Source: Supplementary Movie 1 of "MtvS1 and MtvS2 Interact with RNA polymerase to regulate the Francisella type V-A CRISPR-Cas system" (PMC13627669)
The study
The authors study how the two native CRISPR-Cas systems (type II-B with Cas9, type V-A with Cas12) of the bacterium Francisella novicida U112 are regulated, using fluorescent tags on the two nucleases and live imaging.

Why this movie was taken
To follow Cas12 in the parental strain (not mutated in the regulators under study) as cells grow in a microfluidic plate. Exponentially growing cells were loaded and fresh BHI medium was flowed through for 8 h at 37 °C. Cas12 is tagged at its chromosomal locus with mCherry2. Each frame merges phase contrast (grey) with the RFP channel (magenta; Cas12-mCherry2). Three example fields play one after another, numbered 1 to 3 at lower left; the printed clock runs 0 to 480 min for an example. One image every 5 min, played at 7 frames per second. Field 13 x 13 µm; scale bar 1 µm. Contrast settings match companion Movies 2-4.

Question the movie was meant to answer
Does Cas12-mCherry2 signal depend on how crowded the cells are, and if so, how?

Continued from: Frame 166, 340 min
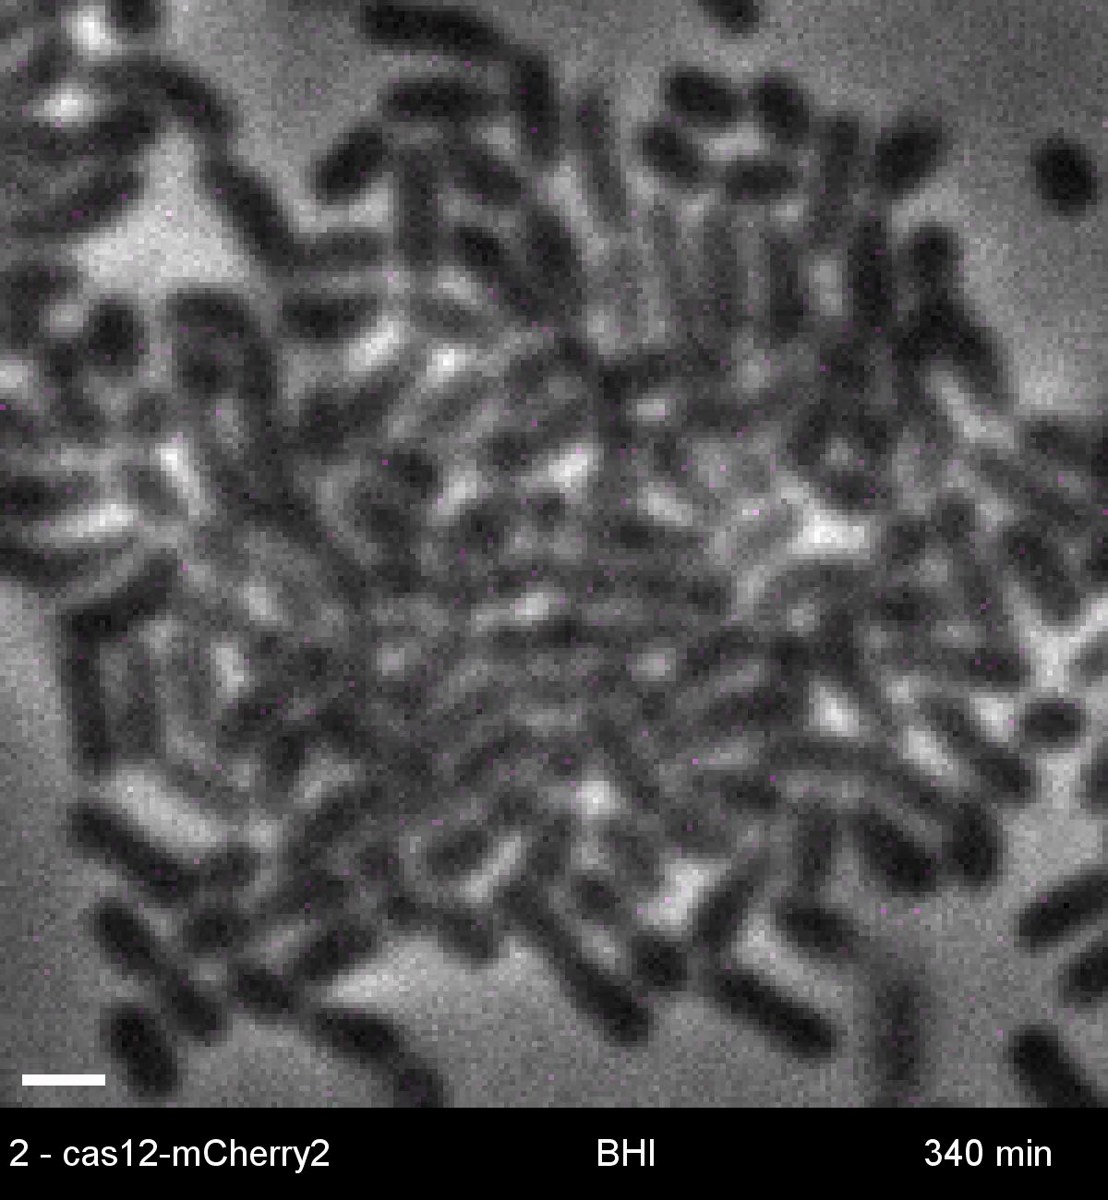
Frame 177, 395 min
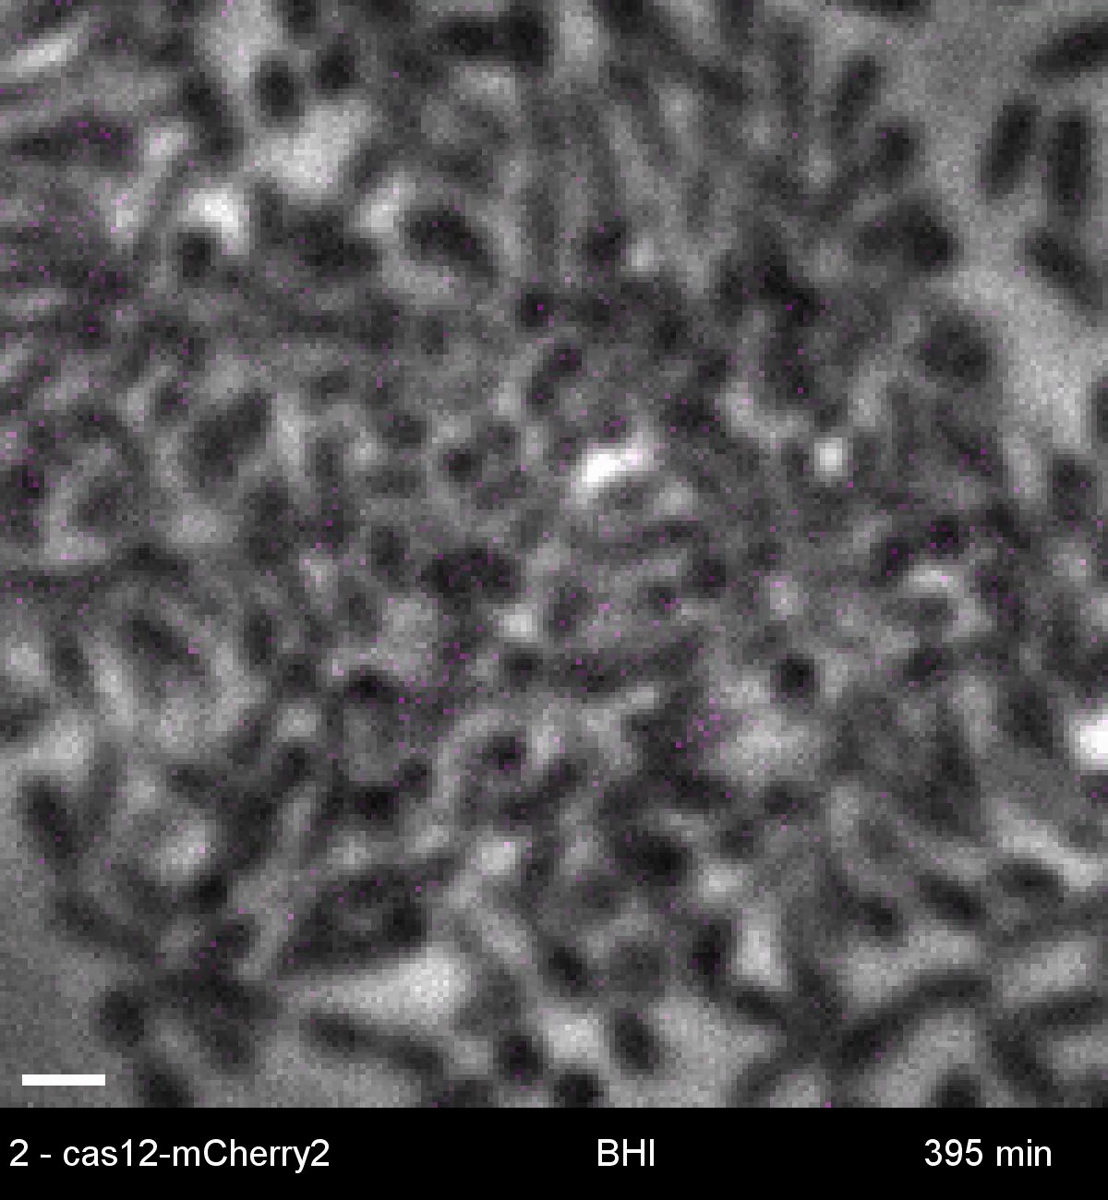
Cas12 is probably beginning to accumulate in the second population, soon after its cells become confined. At 350–360 min the interior still consists mostly of elongated, aligned rods. From 365 to 375 min many become short, round or overlapping profiles and remain so. Growth may be tipping cells upright and stacking them, or some may truly shorten, since in a companion movie this strain rounds up when given spent medium; some rim rods also blur, so a focus shift may contribute. Several cells then barely move from 375 to 395 min, suggesting local jamming.

Cas12-mCherry2 signal starts to climb at about 345–355 min in the dense neighbouring group and about 365–370 min in the cluster core. It is faintly visible by 385 min and clearer at 395 min, gathering over dense cells, including one patch about a cell wide, while open medium and the loose flank stay flat. The rise is still weak, so continued growth of the signal is needed to confirm it.

The core's rise comes perhaps 10–20 min after the first field's, sooner than the founder number alone predicted, so faster crowding could explain it, but chamber-wide timing remains possible. Slower dilution, increased synthesis and a longer light path through stacked cells also remain unresolved.

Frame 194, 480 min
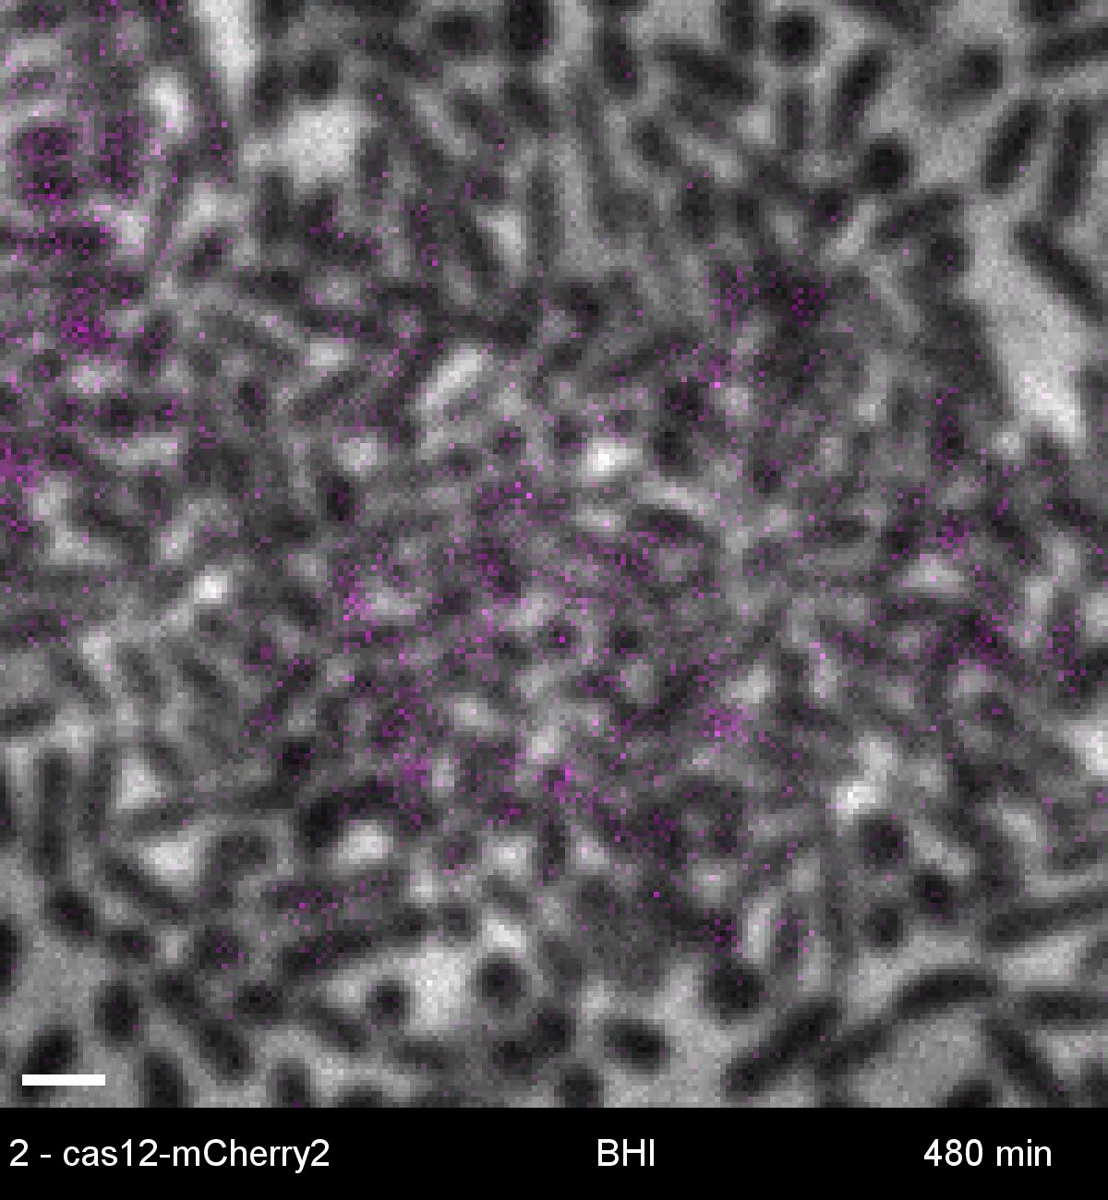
Cas12 keeps accumulating in the packed interior, confirming the tentative rise at 395 min. Cas12-mCherry2 signal strengthens steadily through 480 min in the cluster core and the neighbouring dense group. The cell-wide patch seen at 395 min stays in place and intensifies, so it was not noise. Rods at the loose flanks, beside remaining medium, stay dim. This contrast at one clock time argues against elapsed time or a uniform chamber-wide cue as the sole trigger and favours local crowding, although stacked cells still lengthen the light path.

Growth fills the corner of open medium by about 435–450 min but has clearly slowed elsewhere. Two flank rods barely move or lengthen in 85 min, despite the earlier hourly doubling, yet stay dim. Reduced dilution alone therefore may not suffice; packed cells probably also make more Cas12, perhaps under a local signal or nutrient or oxygen shortage. Sharper rods by 465 min suggest a focus shift, but the signal was already rising.

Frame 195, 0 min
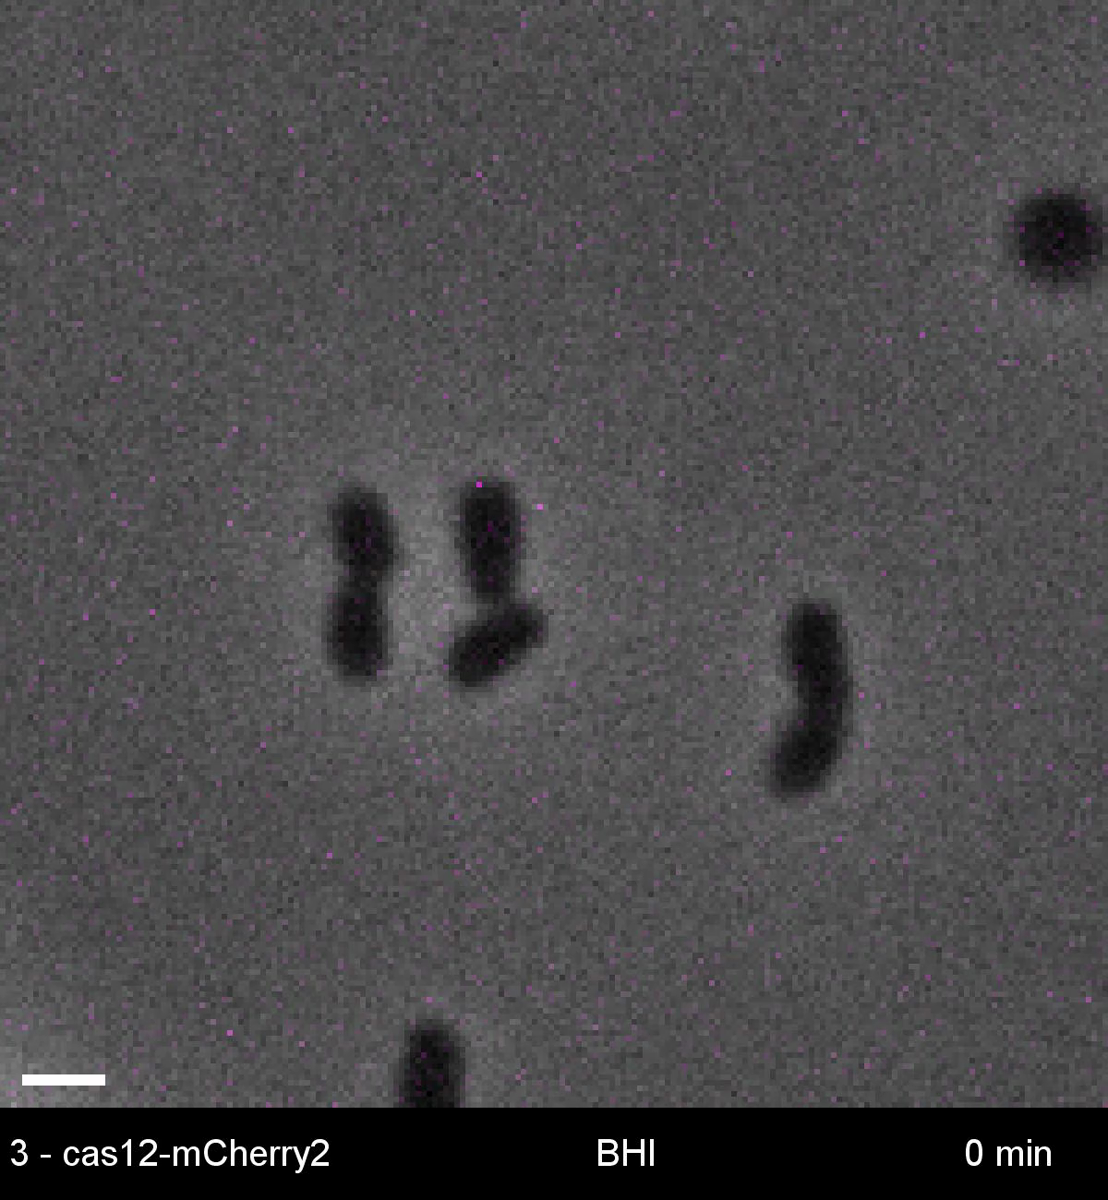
A third sparse population is in active growth without detectable Cas12, so the lost signal again marks a new field, not protein clearance. One pair of daughters, about 1.2 µm each, stays joined at a deep constriction. A second pair is bent sharply at its junction, probably after septum closure, and a curved rod of about 2.5 µm has reached the length at which earlier founders divided. A round profile, about 1.1 µm across against 0.7 µm for the rods, could be an upright cell blurred by focus, a rounded cell or debris; growth should tell.

The mCherry2-channel speckle covers cells and medium alike. All three fields therefore start low, as expected if exponential growth dilutes weakly made Cas12.

With perhaps six or seven founders, between the earlier two fields, crowding and elapsed time predict similar onsets, probably near 365–400 min. The stronger test will be whether packed cells brighten while loose neighbours stay dim.

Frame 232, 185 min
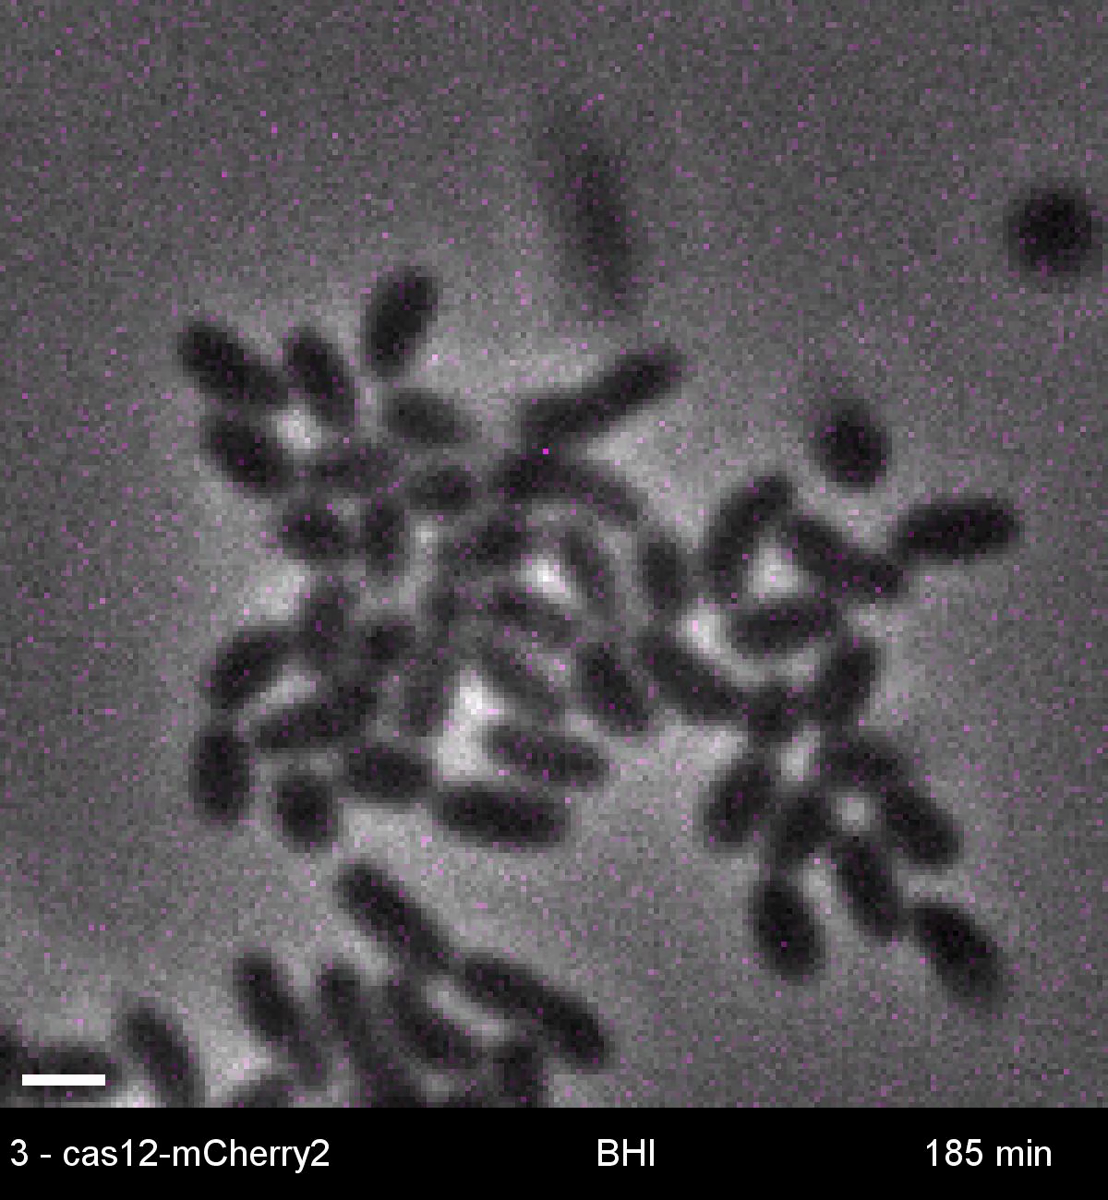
The founders have grown into a loose, branching cluster at about one doubling per hour, still without detectable Cas12. The curved rod has divided by about 15 min, as its length suggested, and its daughters hinge into an L by 30 min. Repeated elongation, division and pivoting at the poles then fold each lineage, and the two main ones meet between 125 and 155 min. About 60 cells are now visible, including a separate group growing in from the edge.

A rod at the upper rim blurs at its outer end by 125 min. The separate blurred cell beyond it, seen from 145 min and longer now, is probably its daughter growing out of the focal plane. The round profile neither grows nor divides in three hours, so debris or an inactive cell is likelier than an upright, growing one.

Cas12-mCherry2-channel speckle is no stronger over touching cells than over medium, so contact again fails to raise Cas12 while growth dilutes it. Crowding now resembles the first field at this time, narrowing the packing-based prediction to roughly 365–375 min.

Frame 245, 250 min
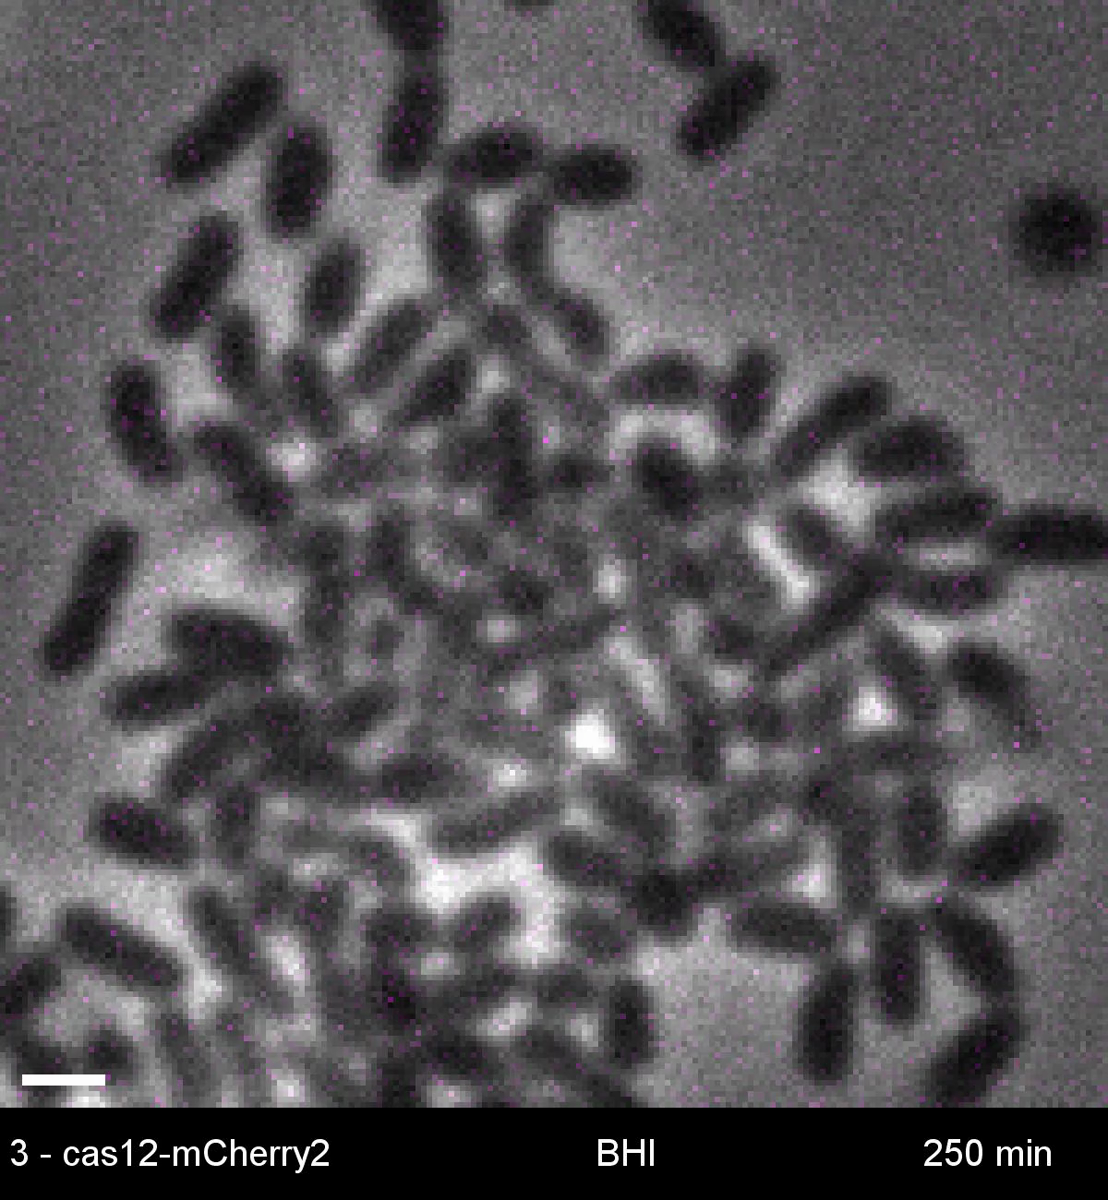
Cells keep doubling about hourly, from roughly 60 to perhaps 120, and their growth folds the loose cluster into a crowded microcolony, still without detectable Cas12. One rod on the lower flank lengthens to nearly 2 µm by 195 min and has divided by 205 min. Such growth shrinks the channel to the neighbouring edge group to scattered pockets. By 220 min many interior profiles look short, round or overlapping, probably because crowded cells tilt or begin to stack; rim cells stay mostly sharp.

At 190 min the blurred outer cell comes sharply into focus, probably by settling flat, and by 195 min two linked daughters lie in its place with another rod beyond them; one daughter elongates and divides by 240 min. Two cells appear on the open flank by 215–220 min, either carried by flow or pushed out. One reaches about 1.9 µm by 250 min, too fast for growth alone, so it probably also tipped flat.

Cas12-mCherry2-channel speckle does not follow cells, consistent with growth dilution. Packing still resembles the first field's, so the 365–375 min prediction stands.

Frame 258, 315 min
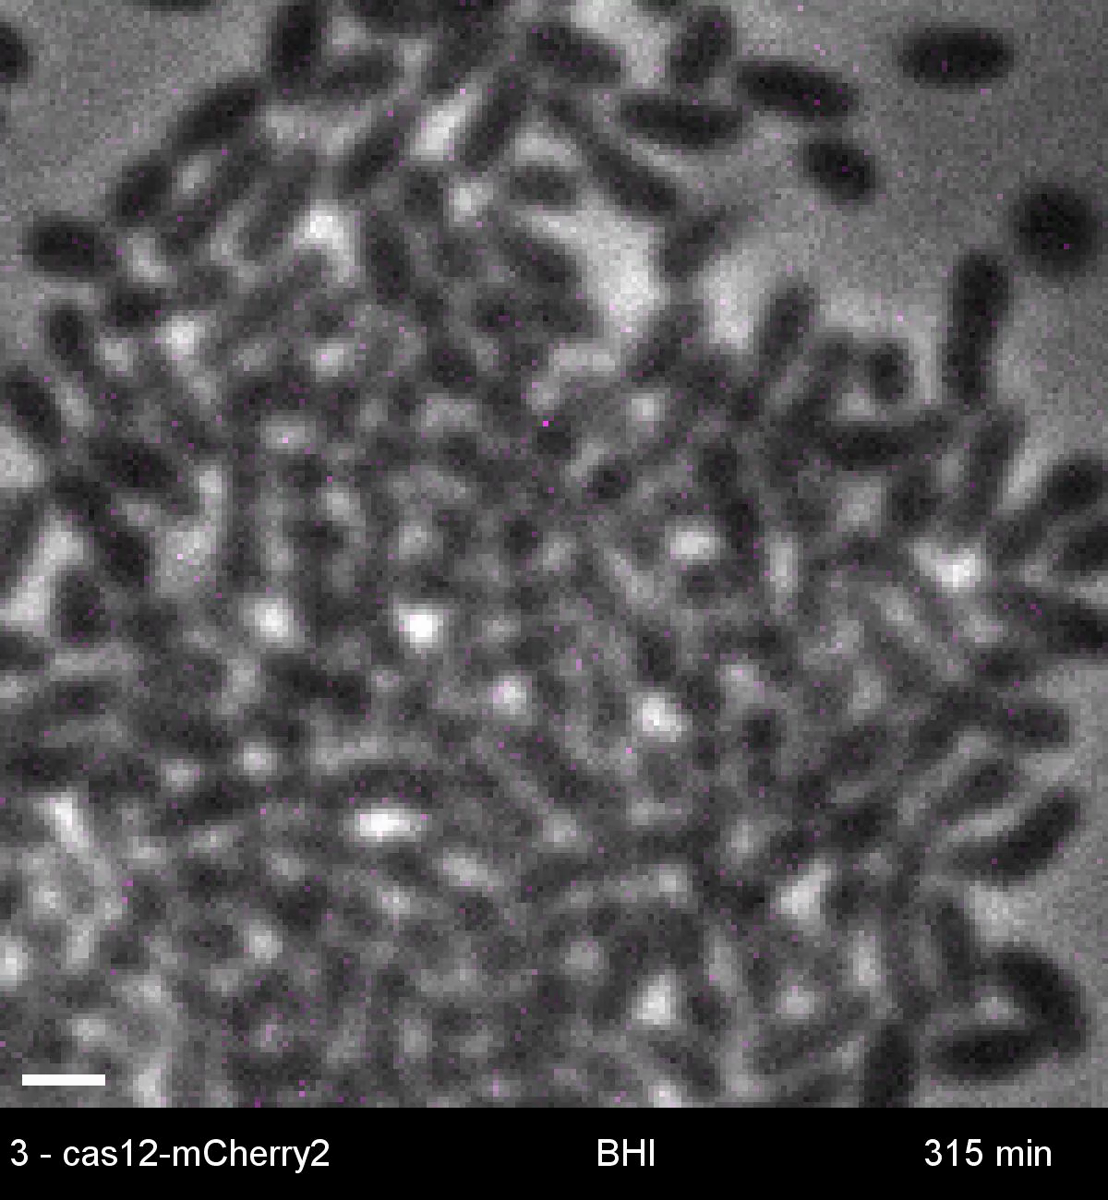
The cells keep growing and dividing, and their expansion fuses the cluster with the edge group into one nearly continuous microcolony, still without detectable Cas12. On the flank facing open medium, one long rod has pinched in two by 260 min, and a neighbour lengthens, then splits by about 270 min. This growth carries the flank past the field edge, making a full count impossible. Rods around the lower bay arch over it and fill it between 280 and 315 min, leaving only small gaps.

Interior profiles look short and round at 270–280 min, align as elongated bands by 295–305 min, then partly shorten again. As in the second field, crowded cells probably reorient reversibly or shift in focus, so the apparent stacking from 220 min was not a steady process.

Cas12-mCherry2 shows only scattered pixels, with no cell filled. Cells are still rearranging, so growth dilution probably continues. Packing falls roughly between the first field's 290 and 340 min states, so the predicted 365–375 min onset still stands.

